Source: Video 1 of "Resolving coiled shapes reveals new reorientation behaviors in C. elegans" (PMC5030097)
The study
The authors film the nematode C. elegans crawling on agar and develop an algorithm that recovers body posture from each image. It searches a low-dimensional space of worm shapes for the one whose computer-drawn image best matches the frame. Earlier centreline (thinning) methods fail when the body overlaps itself.

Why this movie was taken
It is an example of tracking in the escape response assay, in which a 100 ms infrared laser pulse to the head warms the worm by about 0.5 °C. Left: the data, as a binary image of the worm (white on black). Right: the image reconstructed by the algorithm for the same moment. There are no fluorescent markers, and head and tail are not labelled. Assay recordings were at 20 Hz, with 10 s before and 20 s after the pulse; which part this clip covers, its playback rate and the moment of the pulse are not given. Images were cropped, so travel across the plate may not be visible. No clock or scale bar. The strain is not stated for this dataset.

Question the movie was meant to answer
How does the worm's body shape change over the sequence, and how closely does the reconstruction match the data at each moment?

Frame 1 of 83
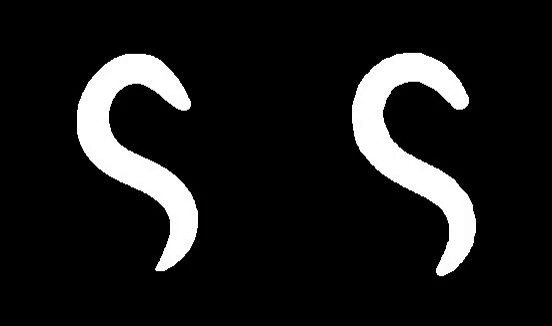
The worm is holding a dorsoventral body wave, the posture it uses to crawl. *C. elegans* lies on its side on agar, and 95 body wall muscle cells pull against a pressurised body and elastic cuticle. Cholinergic motor neurons contract muscle on one side while GABAergic neurons relax the opposite side. Bends passed from head to tail drive the animal forward; waves running the other way drive it backward.

The experiment probes how this system reorganises after brief heating of the head. In other work, noxious heat sensed by neurons including AFD and FLP triggers reversal, often followed by a deep omega turn in which the head sweeps toward or across the body, then forward crawling in a new direction.

Here muscle shortening on opposite sides makes two bends of opposite sign: a deep hook in one half and a shallower curve in the other. The body nowhere touches itself, so its posture is unambiguous. The blunter, hooked end is probably the head and the narrower end the tail. One frame cannot show travel direction, or whether the hook is an exaggerated crawling bend or the start of a turn. The reconstruction captures both bends, with only a slightly blunter tip at the narrower end.

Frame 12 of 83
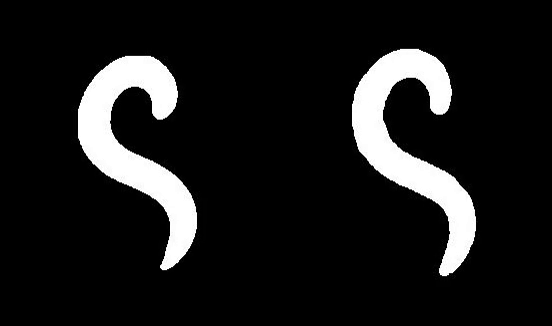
The worm is tightening the bend at its blunter end while the rest of the body holds its posture. This supports calling that end the head, because head and neck muscles have their own motor neurons (including SMD and RMD) and can bend apart from the trunk. The tip barely moves at first, then curls steadily into the hollow of the existing hook, so muscle on the inner side is probably shortening further as the opposite side relaxes.

The mid-body bend and rear curve stay almost in place, so the worm is not passing a wave along its length. It is probably pausing, with deepening head flexion the possible beginning of an omega turn. In other work, SMD and RIV neurons help drive such turns, usually ventrally. A large exploratory head swing remains possible, and heating cannot be assigned as the cause.

The body still does not overlap itself. The reconstruction follows the curl but leaves the head tip slightly less tightly bent than in the data.

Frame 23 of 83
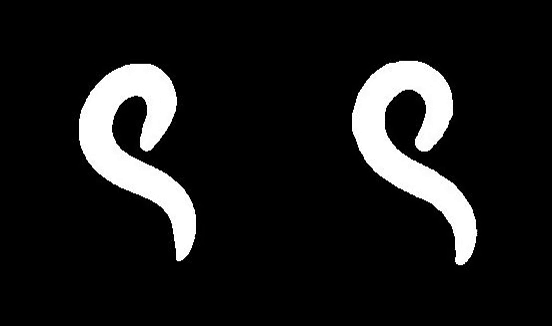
The worm is probably driving its head forward into a deep turn, with the bend passing back along its body. The head first curls a little tighter, to about frame 15; after that the segment ahead of the hook lengthens steadily while the tail segment behind the rear bend shortens, so the body is sliding through both bends. The border between the two bends, which had hardly moved along the body before, now travels about 6% of body length toward the tail: the pause has given way to forward movement.

The front end has straightened somewhat while strong curvature lies farther behind it, as expected if inner-side contraction is handed from head and neck to more posterior muscle. Motor neuron circuits and stretch feedback are thought to coordinate this handover. The closing loop favours an omega turn over a brief head swing, although head contact has not occurred. A tail-first reversal is possible if the head–tail assignment is wrong.

The reconstruction follows this change, but its loop remains more open and its head tip blunter.

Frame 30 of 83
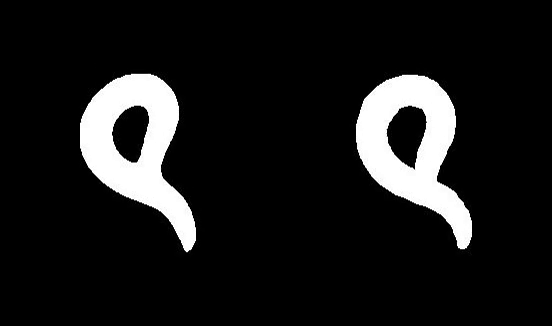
The worm has completed the closure of its turn: the presumed head advances until it meets the worm's own trunk, enclosing the space inside the bend. Contact follows a steady approach, and the junction then shifts slightly tailward and broadens. The head is probably still advancing, pressing along the trunk or starting to cross it, but no tip emerges on the far side.

The body behind the junction keeps shortening and its rear bend flattens, supporting forward sliding with the opposite bend passing off the tail. Sustained inner-side muscle contraction, now behind the neck, probably holds the loop. This strengthens the omega-turn reading; heating remains unproven as its trigger.

The silhouette no longer separates head from trunk, so more than one posture could fit it. The reconstruction recovers the closed loop and an overlapping head, but its junction is sharper and its tail blunter and more hooked. Agreement in outline does not confirm the hidden tip's position.

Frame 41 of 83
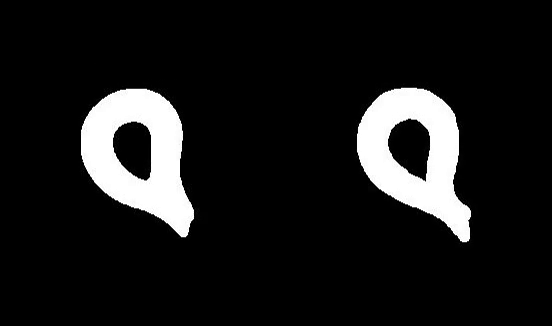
The worm is sliding through its closed loop, so its presumed head now lies close to its tail. The loop persists, its enclosed space growing by about an eighth, while the free tail segment shortens and its opposite bend straightens away. This suggests that inner-side contraction is still being handed to more posterior muscle as forward movement continues, so each body segment enters the turn in succession.

The head-side outline first fills the angle beside the tail, then develops a small shoulder and notch just ahead of the tail tip. The shoulder is probably the head tip, now pushing along the tail. Nothing emerges on the far side, and the silhouette has lost only about 4% of its open-posture area, so sliding alongside the body now seems likelier than the crossing I considered earlier, although partial overlap could be hidden.

The reconstruction also places two tips close together, but separates them with a deeper notch and leaves the tail longer and blunter. Its silhouette has lost about 8% of its area, so it lays the ends over each other more than the data require and is weak support for pure side-by-side contact. A backward-moving worm with its ends swapped could still give the same outlines.

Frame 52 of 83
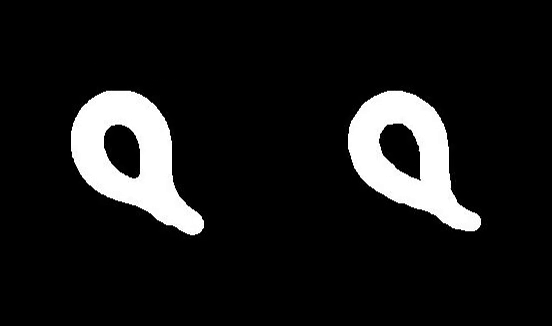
The worm's presumed head is overtaking its tail, completing the reorientation of the front end while the trunk stays looped. The blunt shoulder advances steadily past the pointed tip, which is drawn back to a small nub and then a faint step along the head's flank. A blunt leading end and tapered trailing end favour forward sliding over the swapped-ends alternative, without excluding it.

The head now veers outward, opposite to the loop's curvature. Head and neck muscles on the loop's outer side are probably starting the next crawling bend, though contact with the tail could also deflect the head. The trunk keeps its deep bend and the enclosed space shrinks by only about a sixth, so the turn has not yet unwound.

The reconstruction loses its separate tail tip around frames 45–46, before the data do, because it stacks the tail on the head: its silhouette falls about 12% below its open-posture area, against about 4% in the data. It then converges on a similar single blunt projection. With the tail largely merged into the silhouette, its exact position is inferred rather than seen.

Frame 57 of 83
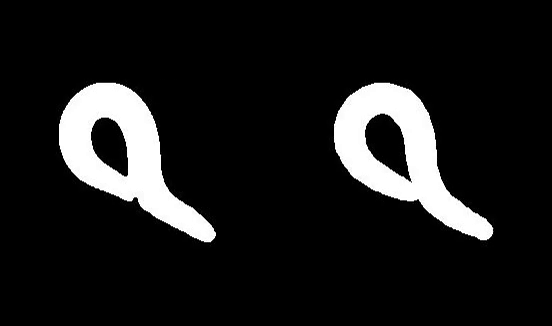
The worm is driving its head out past the loop while its tail slides back along the head and neck, the forward movement that will let the turn open. The head segment beyond the junction lengthens slowly at first, then faster. The step marking the tail tip retreats along its flank until a small notch separates tail from neck, so the tail has emerged from the merged silhouette.

The outward bend remains near the junction as more head passes through it, and the head stays on course after the tail has withdrawn from beside it. This favours an active opposite bend, handed from head to neck muscle, over the simple deflection by the tail I considered earlier. The trunk stays deeply flexed and the loop closed, so both bends probably coexist as parts of a backward-passing wave.

The reconstruction shows the tail step more strongly before the notch appears, then matches its position with a shallower notch. This supports side-by-side contact, but does not exclude slight overlap.

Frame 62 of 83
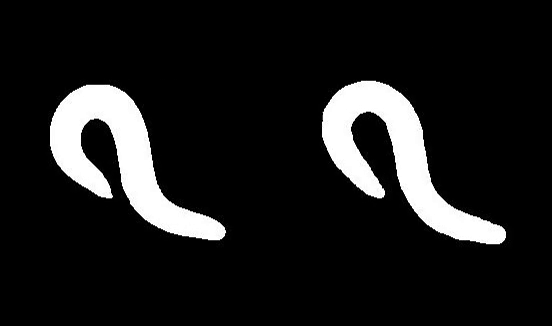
The worm has opened its loop: its tail pulls free of the neck, and the body returns to an open S-shape. The notch beside the tail deepens while the rest of the posture barely changes (frame 58), then breaks through to the enclosed space in a single step (59). In that same step the head swings sharply toward the loop's outer side, by about 30 degrees over two frames, before easing partly back. The neck bend may therefore have levered the neck off the tail; alternatively, release from the thin water film around the worm freed the head to swing. The order cannot be resolved at this frame interval.

The exposed tip is finely tapered and lies on the side of the neck it approached, strengthening the head–tail assignment and favouring side-by-side contact over crossing. The opposite bend deepens behind the head, now without tail contact, so outer-side neck muscle is probably shortening actively. The original deep bend persists in the rear body, suggesting the turn leaves by passing tailward rather than by the whole body relaxing.

The reconstruction opens at the same step, with a narrower gap at first, then a wider one, and a blunter tail.

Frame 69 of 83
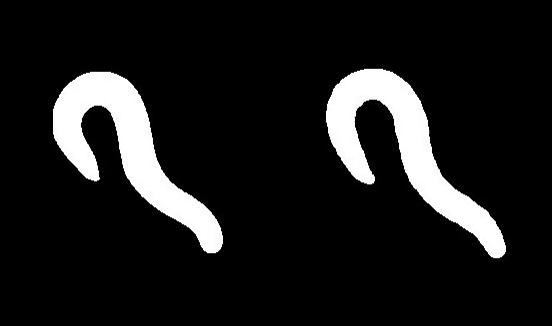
The worm is beginning the next half-cycle of its crawling wave: its head now flexes back toward the same side as the deep turn. The tip starts to dip soon after the loop opens, then curls steadily. Muscle on the loop's inner side is probably shortening again at the head while the outer side relaxes. In other work, SMD and RMD neurons help generate such alternating head bends.

The opposite neck bend becomes shallower and lies farther behind the head tip. The tail segment beyond the deep bend shortens and draws away from the neck. Three bends of alternating sign now coexist, strengthening the view that the turn is being passed tailward during forward crawling rather than relaxing everywhere at once. The deep bend has not yet left the rear body, so exit from the turn is incomplete.

The reconstruction follows this sequence, but its head bend is shallower and its head tip narrower, while its tail remains blunter.

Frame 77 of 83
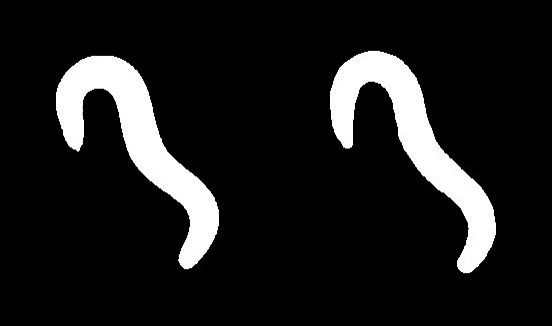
The worm is crawling out of its turn, passing the new head bend back into the neck while the deep bend nears its tail. The head curls further toward the turn's inner side, forming a brief tight hook, then extends beyond it. The tip becomes less sharply flexed and the strongest curvature lies farther behind it, so inner-side contraction is probably being handed from head to neck muscle while the head muscles begin to ease.

The tail segment continues to shorten and swings outward, opening the deep bend from an inward-pointing hook to a nearly parallel-sided arch. This is tailward passage, not relaxation: the peak curvature of the deep bend stays the same within a few per cent while its position moves about 9% of body length toward the tail, and the border with the neck bend moves with it. The arch looks more open because less tail remains beyond the peak. Three alternating bends persist, as in crawling, but the deep bend has not fully left.

The reconstruction underplays the brief head hook, then matches the longer curve closely.

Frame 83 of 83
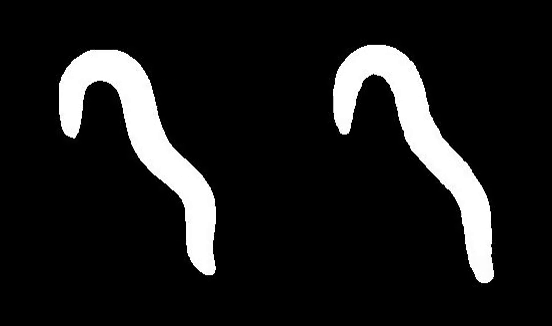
The worm is starting another half-cycle of its crawling wave, with its head now swinging toward the outer side of the turn. The head first holds its inward curve, then reverses abruptly, mostly within one frame interval (80–81), and its tip ends up flexed outward. Outer-side head muscle is probably shortening as the inner side relaxes, while the earlier inward bend persists, weaker, behind it in the neck. Four bends of alternating sign now lie along the body, as expected of rhythmic crawling.

The rest of the body has almost stopped progressing. The border ahead of the deep bend moves only about 1% of body length toward the tail, far less than in the preceding frames, and the arch keeps its curvature. The head is therefore bending ahead of the trunk wave, and the worm may be slowing as it leaves the turn. The clip ends with the deep bend still in the rear body, so the omega-like turn is nearly, but not fully, complete. Its trigger remains unproven.

The reconstruction straightens its head earlier and more gradually than the data, and finishes with a shallower neck bend and narrower head, but captures the overall posture.

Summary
*C. elegans* crawls by passing alternating muscle contractions along its body, which slides through the resulting bends. Here the worm makes a deep, omega-like turn and resumes crawling. It starts as an open S with its presumed head hooked (frame 1) and pauses while the hook tightens (12), then slides forward through it (23). The head first meets the trunk and closes a loop at frame 26. The head then slides beside the tail (41), overtakes it (52) and bends outward while the trunk stays looped (57). The loop opens at frame 59, as the head swings sharply outward. New head bends follow to the inner side (69–77) and then the outer side (83). The deep bend passes toward the tail at nearly constant curvature, slows in the last few frames and does not fully leave. The head ends up pointing roughly opposite to the body's initial heading.

If every 20 Hz frame was kept, the clip lasts about 4 s and the loop stays closed for 33 frames, about 1.65 s. No pulse or reversal is identifiable, so heating is unproven as the trigger. The authors' Video 3, a different sequence with the pulse marked, has a similar loop: it closes well after the pulse, stays closed for 34 frames and also brings the two ends past each other. After head heating, a reversal, then an omega turn, then forward crawling is the usual order (PMC3703451).

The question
The body changes from an open S to a closed loop and back to an open wave. The movie answers this part clearly in outline, although head and tail are inferred. The reconstruction matches the overall posture throughout, including the loop's closure (26) and opening (59), in the same frames as the data. Local errors recur: a blunter tail, a sharper junction (30), a shallower head bend (69) and a straighter head (83).

After best alignment, the two silhouettes share 79–88% of their combined area in open postures and 87–93% in closed ones. The poorest matches come near the tight head hooks (around 12–14 and 72–74). The high overlap of the closed loop is not proof of the right posture, because merged ends leave little outline to disagree about: near frame 48 the reconstruction stacks its ends, losing about 12% of its visible area, while the data lose about 4%. Tip positions after opening support the tracked solution. Accuracy is therefore answered partly: similarity can be measured, but no independent centreline is shown.

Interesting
1. The head starts an opposite bend while the trunk is still looped (frames 52–57), and the bend persists after the tail leaves. Head circuits may restart the crawling rhythm before the turn ends. In other work, SMDV, RMDV and RIV are active during turns, more so in ventral ones, and SMD also follows ordinary head swings (PMC13246447). I am moderately confident. Calcium imaging of SMD and RMD, with brief optogenetic silencing, would test this.

2. The head appears to slide along the tail rather than cross it (41–57): little silhouette area is lost and the tail reappears on the side it came from. Touch or body stiffness may guide it, or the agar's water film may hold the surfaces together until the neck swings away (59). I am fairly confident of the sliding, apart from slight overlap, but not of the cause. Greyscale imaging could resolve any overlap, and touch-defective *mec-4* mutants and altered surface moisture would separate the explanations.

3. The deep bend passes tailward with strong curvature while the opposite neck bend behind the head after opening reaches only about half of it, and net bending roughly doubles before contact (from about 90 to 190 degrees). The turn may therefore be a travelling wave riding on a one-sided bias rather than just a larger wave. The authors' caption to Video 3 likewise describes turning as the body wave superimposed on curvature dynamics. I am moderately confident, from one worm. Curvature maps from many turns, compared with ordinary crawling and with muscle calcium, would separate the two components.

